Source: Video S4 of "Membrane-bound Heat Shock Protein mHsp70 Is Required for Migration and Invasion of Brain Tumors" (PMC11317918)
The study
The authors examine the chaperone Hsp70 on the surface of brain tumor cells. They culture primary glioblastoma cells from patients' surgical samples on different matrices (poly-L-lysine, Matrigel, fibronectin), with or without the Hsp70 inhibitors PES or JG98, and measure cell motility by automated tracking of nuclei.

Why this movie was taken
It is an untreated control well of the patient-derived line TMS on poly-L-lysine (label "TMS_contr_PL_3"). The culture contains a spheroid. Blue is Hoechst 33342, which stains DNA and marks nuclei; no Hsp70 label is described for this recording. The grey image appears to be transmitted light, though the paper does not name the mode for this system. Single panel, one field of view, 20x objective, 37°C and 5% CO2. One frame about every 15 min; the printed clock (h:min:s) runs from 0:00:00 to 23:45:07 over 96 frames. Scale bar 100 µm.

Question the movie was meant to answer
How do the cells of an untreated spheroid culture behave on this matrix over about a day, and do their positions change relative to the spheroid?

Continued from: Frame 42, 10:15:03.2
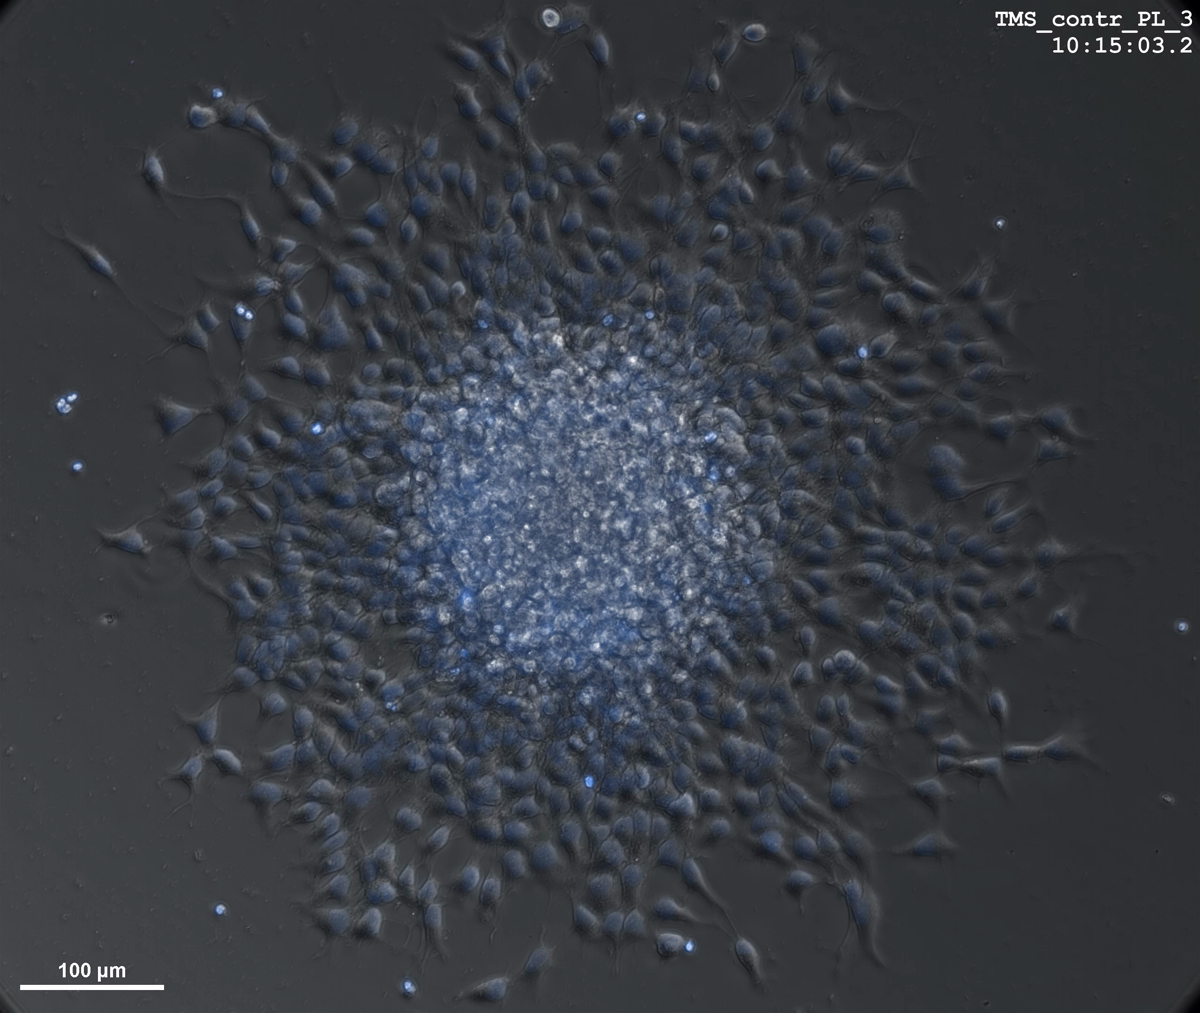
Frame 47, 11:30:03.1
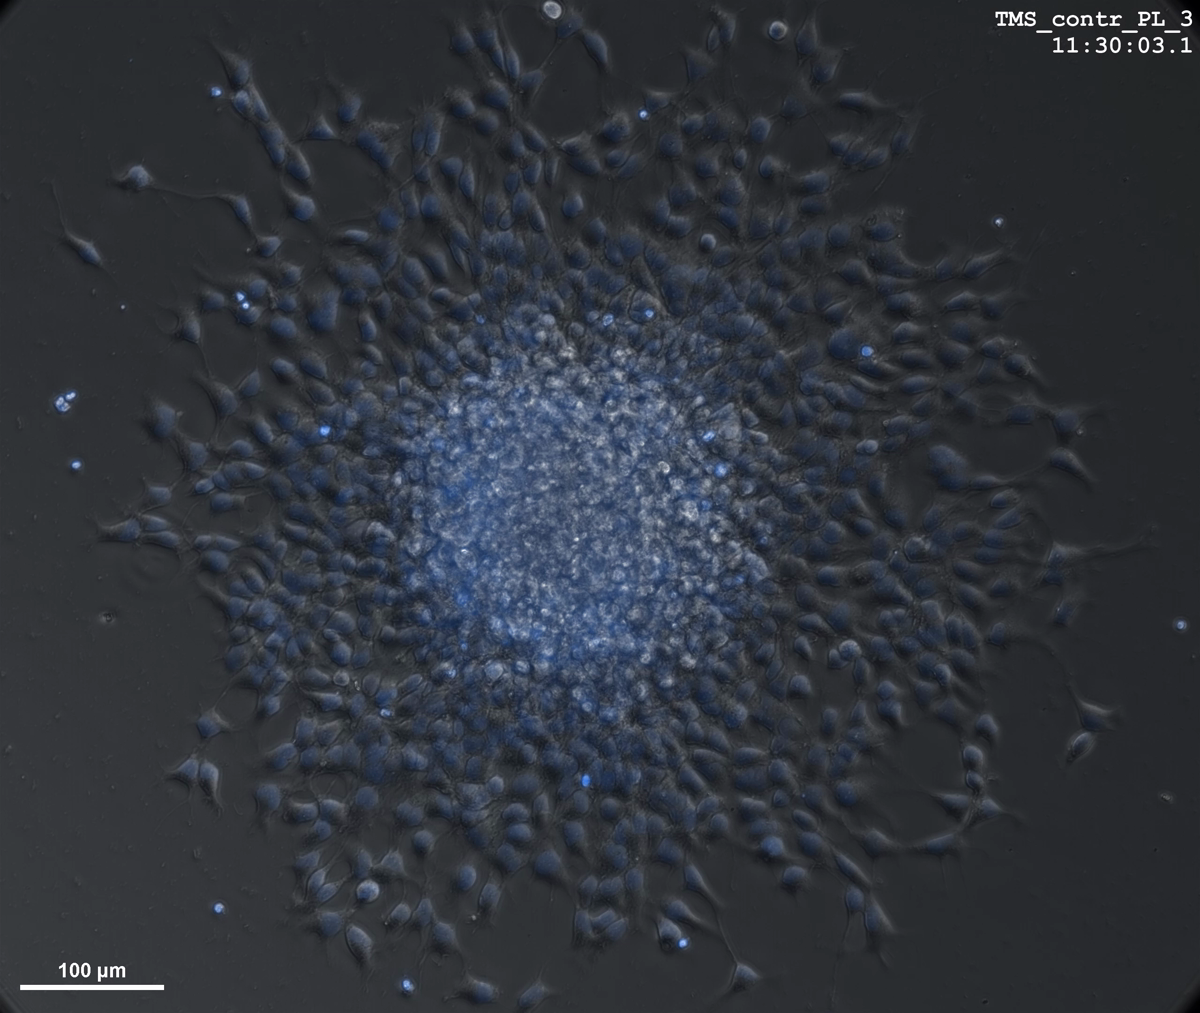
The ring is loosening as rim cells pull outward in files and on tethers, while the core keeps its extent. At the upper left, the rounded cell that had rejoined the ring spreads again, and its file now points outward. Its return was therefore temporary, and rounding did not end its motility. Its former partner edges about 15 µm outward and rounds up, still held by the long curved process.

At the lower right, the chain breaks. Two cells now lie further out on a thin process running back to the ring, while others link into an arc around bare substrate. They are probably the former leaders, though crossing paths make this uncertain. I overstated the durability of adhesion there: these contacts can also be remade or lost.

The rounded top-rim cell shifts about 15 µm sideways without dividing, so reduced adhesion looks likelier than ordinary mitosis. A newly round, refractile cell in the lower-left ring could be entering mitosis, but no division is resolved.

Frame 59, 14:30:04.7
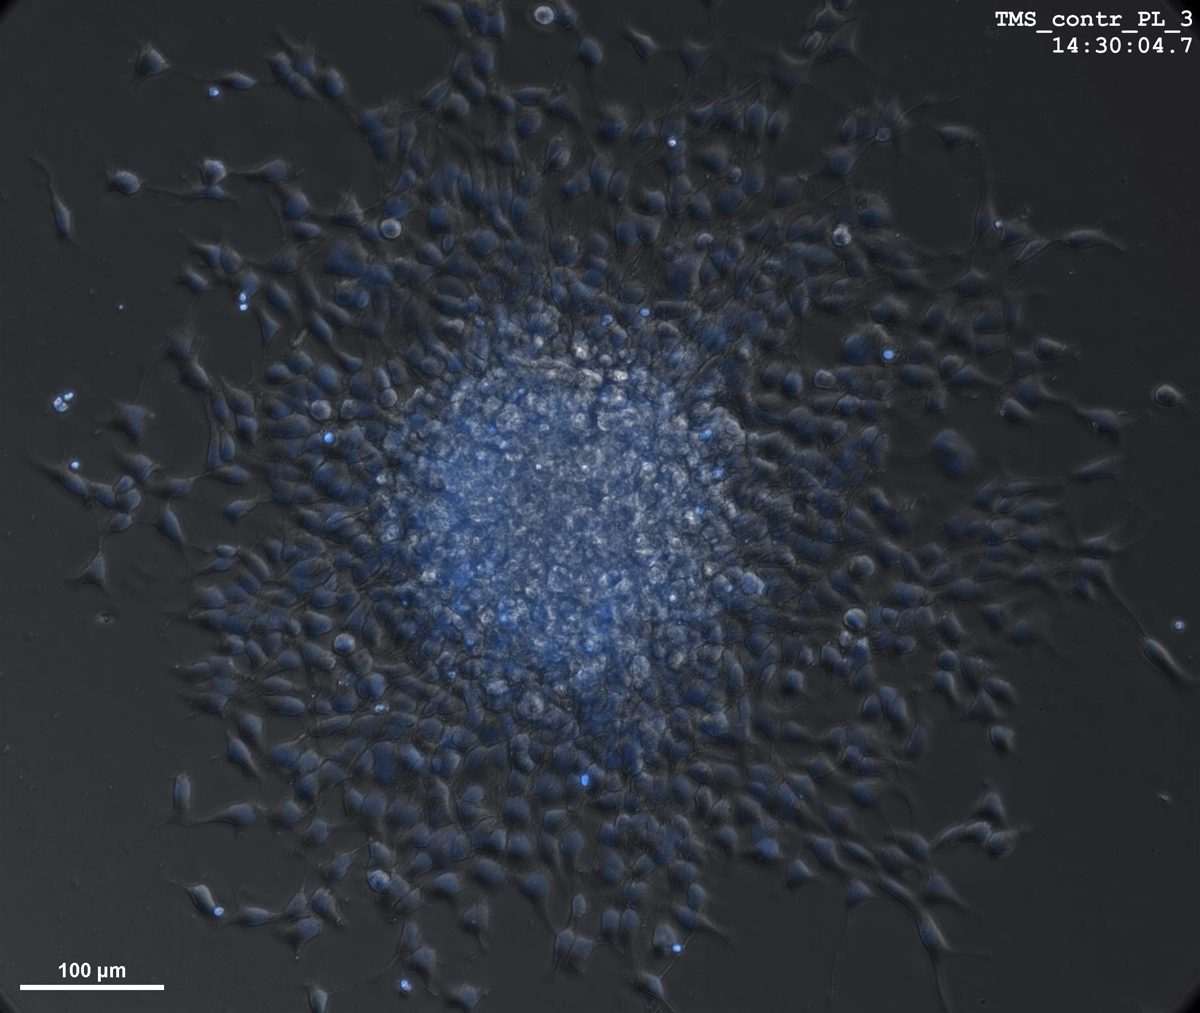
The colony has clearly expanded over these three hours, with rim cells advancing unevenly on several sides while the core keeps roughly the same extent. Cells have reached condensed spots that previously lay on bare substrate at the left, lower left and upper right. These spots barely moved, so unlike debris carried on cells, they serve as fixed landmarks for real outward migration. At the left, a group moves out roughly 40 µm, opening a bare gap behind it.

Some strays still regain contact. At the lower right, one tethered cell rounds and apparently returns toward the ring. At the upper left, a rounded cell leaves its file and settles beside the curved process, so rounding again coexists with motility.

Rounded cells meet different fates. The top-rim one stays round to 13:00 and then respreads as a single cell, which favours weakened adhesion. The one in the lower-right ring, round since about 10:00, splits into two bodies at 14:30, so it was probably in a mitosis prolonged to over four hours. The round cell in the lower-left ring remains undivided for three hours, and another nearer the core has persisted for about 1.5 hours; slow mitosis is now possible for both. Focus changes still obscure movement inside the core.

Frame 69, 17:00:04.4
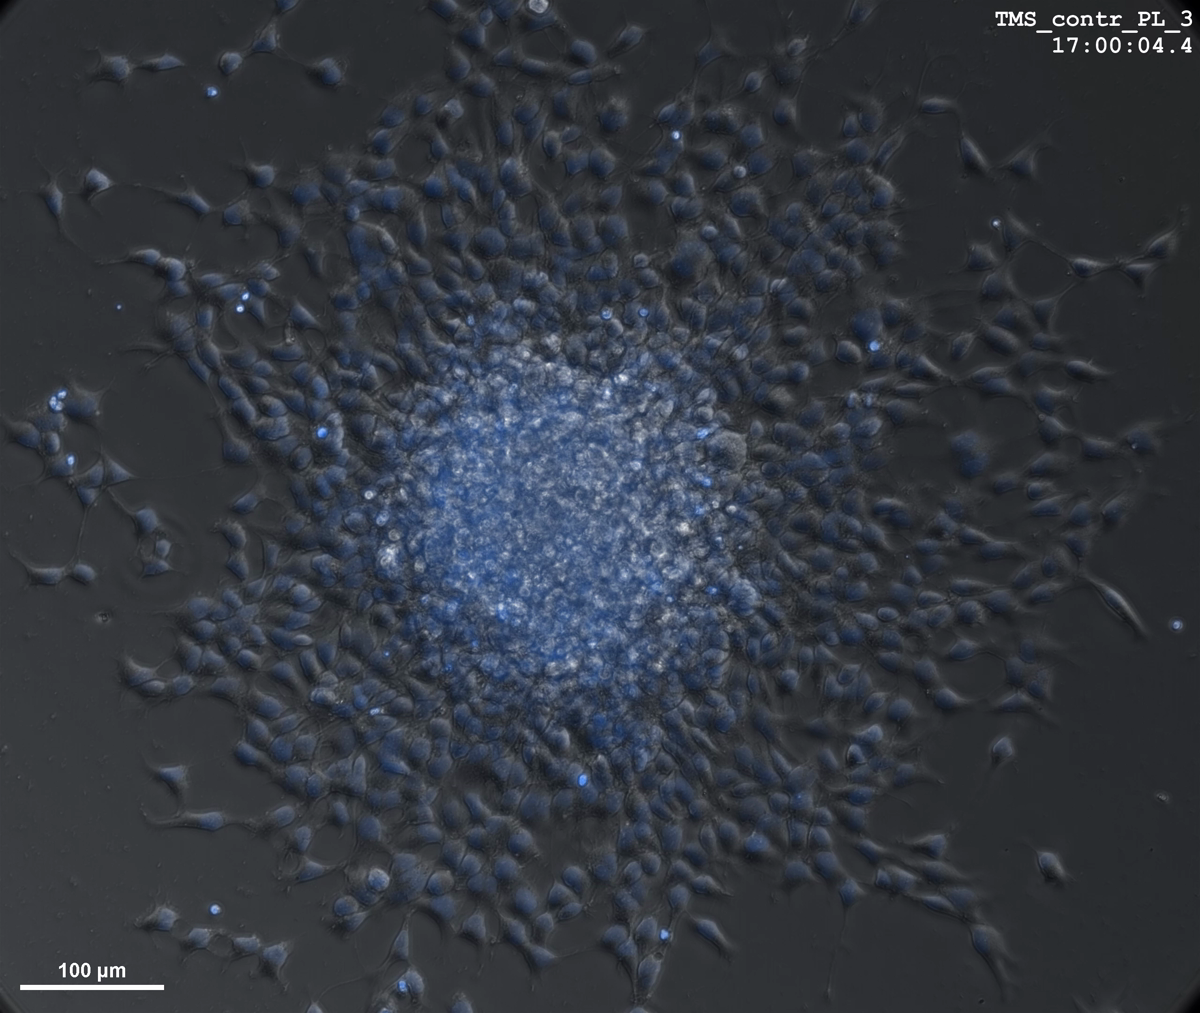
The colony's left rim has shed a group of cells: it now lies across a wide bare gap from the ring, its members still joined by processes. Its cells have reached the nearly stationary condensed cluster beyond, so outward traction probably overcame adhesion to the ring while some contacts within the group held. The core keeps roughly its extent.

Other rims move unevenly. At the lower right, a cell breaks away and covers about 35 µm by 15:15, then moves little more, so isolation does not ensure continued migration. At the right, the long-tethered leader runs on to the edge of the field at 15:00 and is gone by 15:15; its follower then slides into the process left behind. A rounded upper-left cell advances about 20 µm, still on a curved process.

Several round ring cells divide. Daughter pairs appear at the upper right at 14:45, at the lower right and in the lower-left ring near the core at 15:00, and at the upper left at 15:45; another in the left ring probably follows at 16:00. These cells had been round for roughly one to three hours. The outer lower-left cell stays round after about 5.5 hours, so any mitosis there is greatly delayed. A refractile clump appearing at the core's left margin by 16:15 persists, perhaps dying cells.

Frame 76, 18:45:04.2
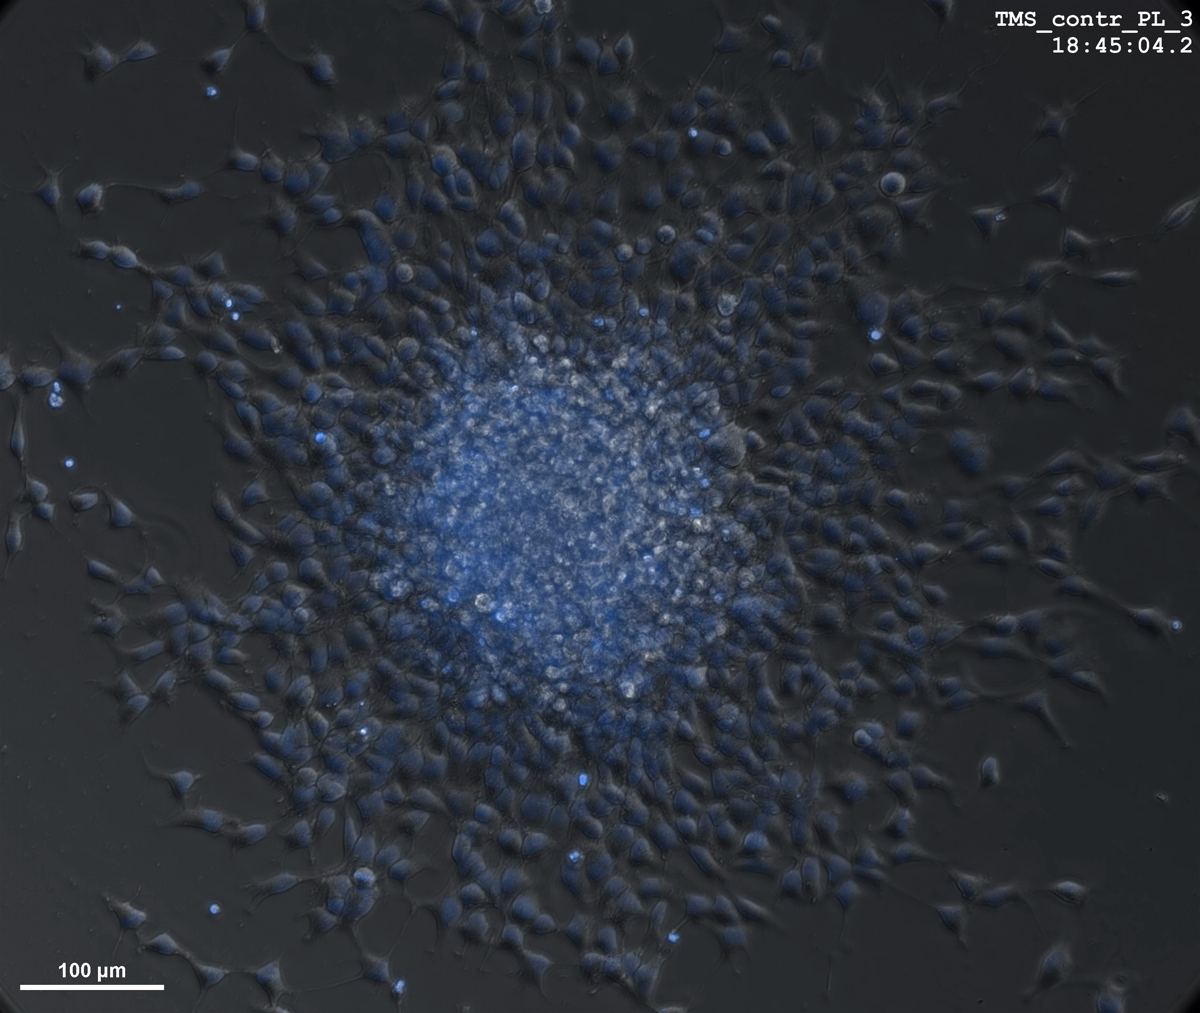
The colony keeps spreading, and its detached left group is partly reconnecting with the ring: a file of linked cells now bridges the top of the bare gap. Ring cells probably move out to meet the group, but the gap itself stays open, so separation from the sheet can be temporary even for a whole group. Meanwhile cells pull off a condensed spot they had reached and leave it in place, so it stayed bound to the substrate as they passed. Another member is nearing the edge of the field, where the furthest migrants will be lost to tracking.

The spindle cell at the right rim advances roughly 30 µm to reach a stationary spot. In the lower ring, a small granular body with a condensed nucleus, probably a dead cell, is evident by 18:00 and drifts about 25 µm toward the core, coming to lie on a spread cell that may carry it.

Several ring cells round up above the core and at the upper right, some for at least 30–45 minutes, without resolved division. The outer lower-left cell stays round after about 7 hours, so its mitosis is either extremely prolonged or arrested, or its adhesion is weak. The clump at the core's left margin fades by 18:30, which weakens my suggestion of dying cells, though focus varies.

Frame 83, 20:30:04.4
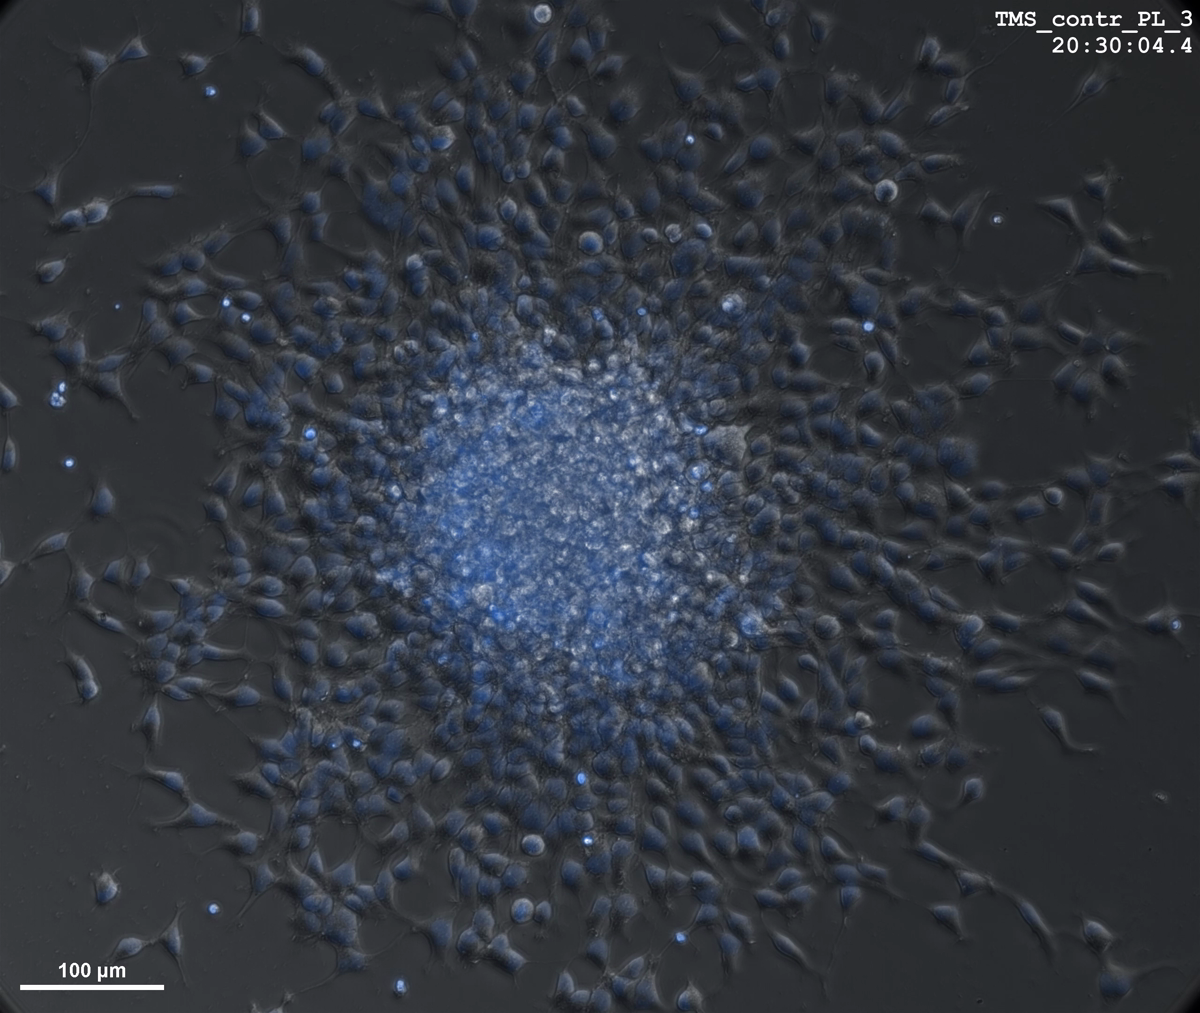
The colony keeps dispersing as a changing network of cells: contacts break at some rims and form at others, while the core keeps roughly its extent. At the upper left, the file of cells that reached toward the ring now lies apart from it, yet a new process about 80 µm long joins it to the pair further out. Strays can thus connect with each other as well as with the ring. Cells along the lower edge of the left gap now form a second bridge. At the upper right, spindle cells gather into a linked cluster, and at the lower right a chain extends outward from the ring.

One upper-right cell retreats about 25 µm from a condensed spot, leaving it in place.

The persistently round lower-left cell resolves into two daughters by 19:15, after about 7.5 hours rounded, and they flatten within the next hour. It was therefore probably held in a very prolonged mitosis rather than permanently arrested. A second cell, above and to the left of the core, divides at 20:15. A round upper-right cell stays undivided throughout, favouring another delayed mitosis or weak adhesion. Another has rounded in the lower ring by 20:00.

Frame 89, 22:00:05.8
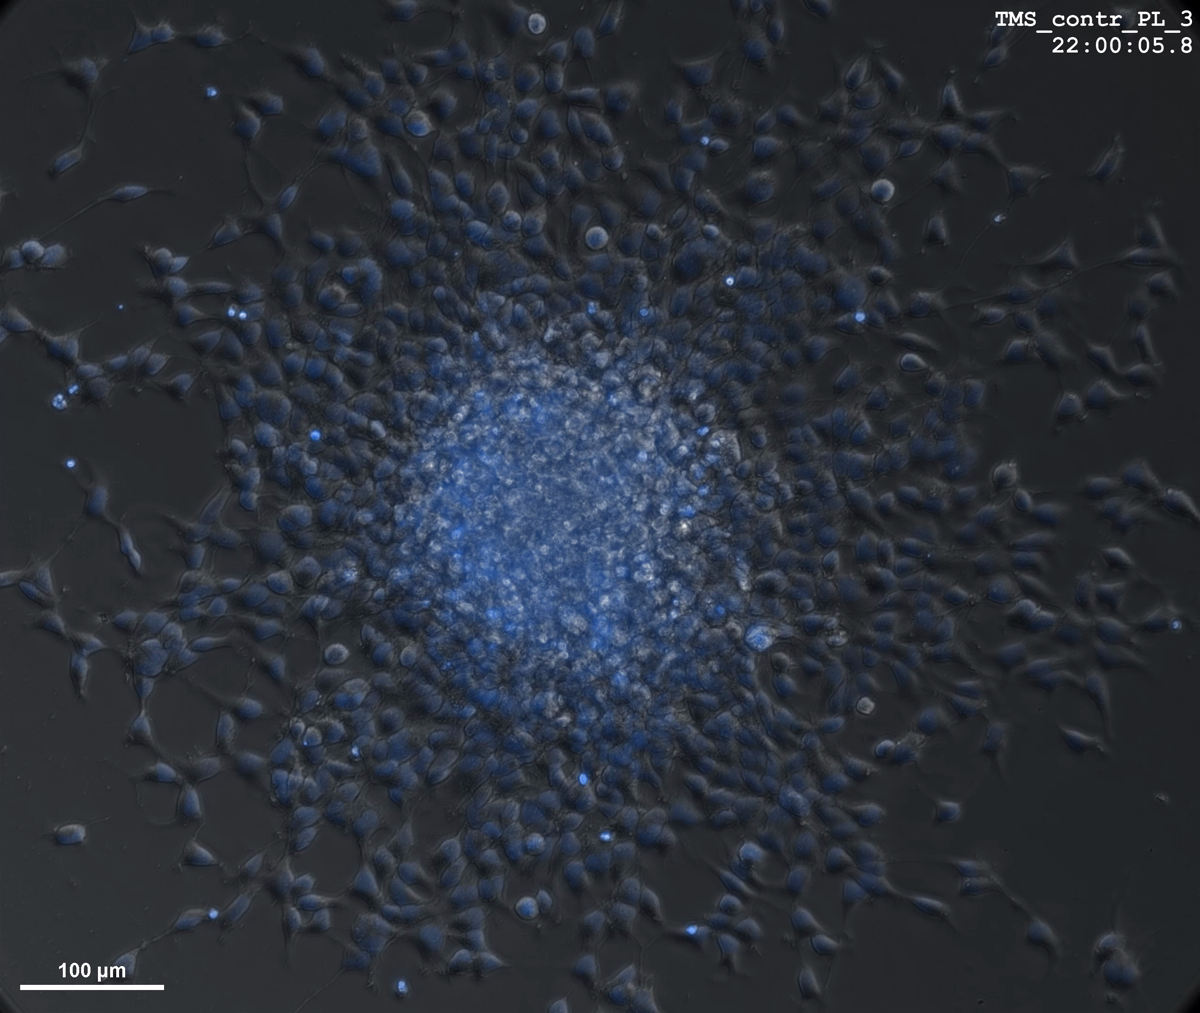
The colony keeps loosening into separate, shifting groups, while the core keeps roughly its extent. At the upper right, the gathered cells spread into a looser arc, so that cluster was short-lived. At the lower right, the outward chain no longer visibly connects to the ring, though its outer cells remain in file. At the upper left, a rounded member of the stray file moves roughly 40 µm outward, yet the long process to the outer pair persists. Individual contacts therefore seem to turn over independently.

At the lower left, an isolated, rounded cell travels about 45 µm without a visible tether, showing that neither neighbours nor full spreading is required for motility. Nearby, a stray reaches a stationary condensed spot, and processes now link it toward the ring.

Two round ring cells divide: one above and to the right of the core at 20:45, after nearly three hours rounded, and one in the lower-right ring at 21:45, after just over an hour. Round cells at the upper right, above the core and in the lower ring stay undivided for these 90 minutes, so the time spent round varies widely between cells. A new one rounds at the lower left by 21:45.

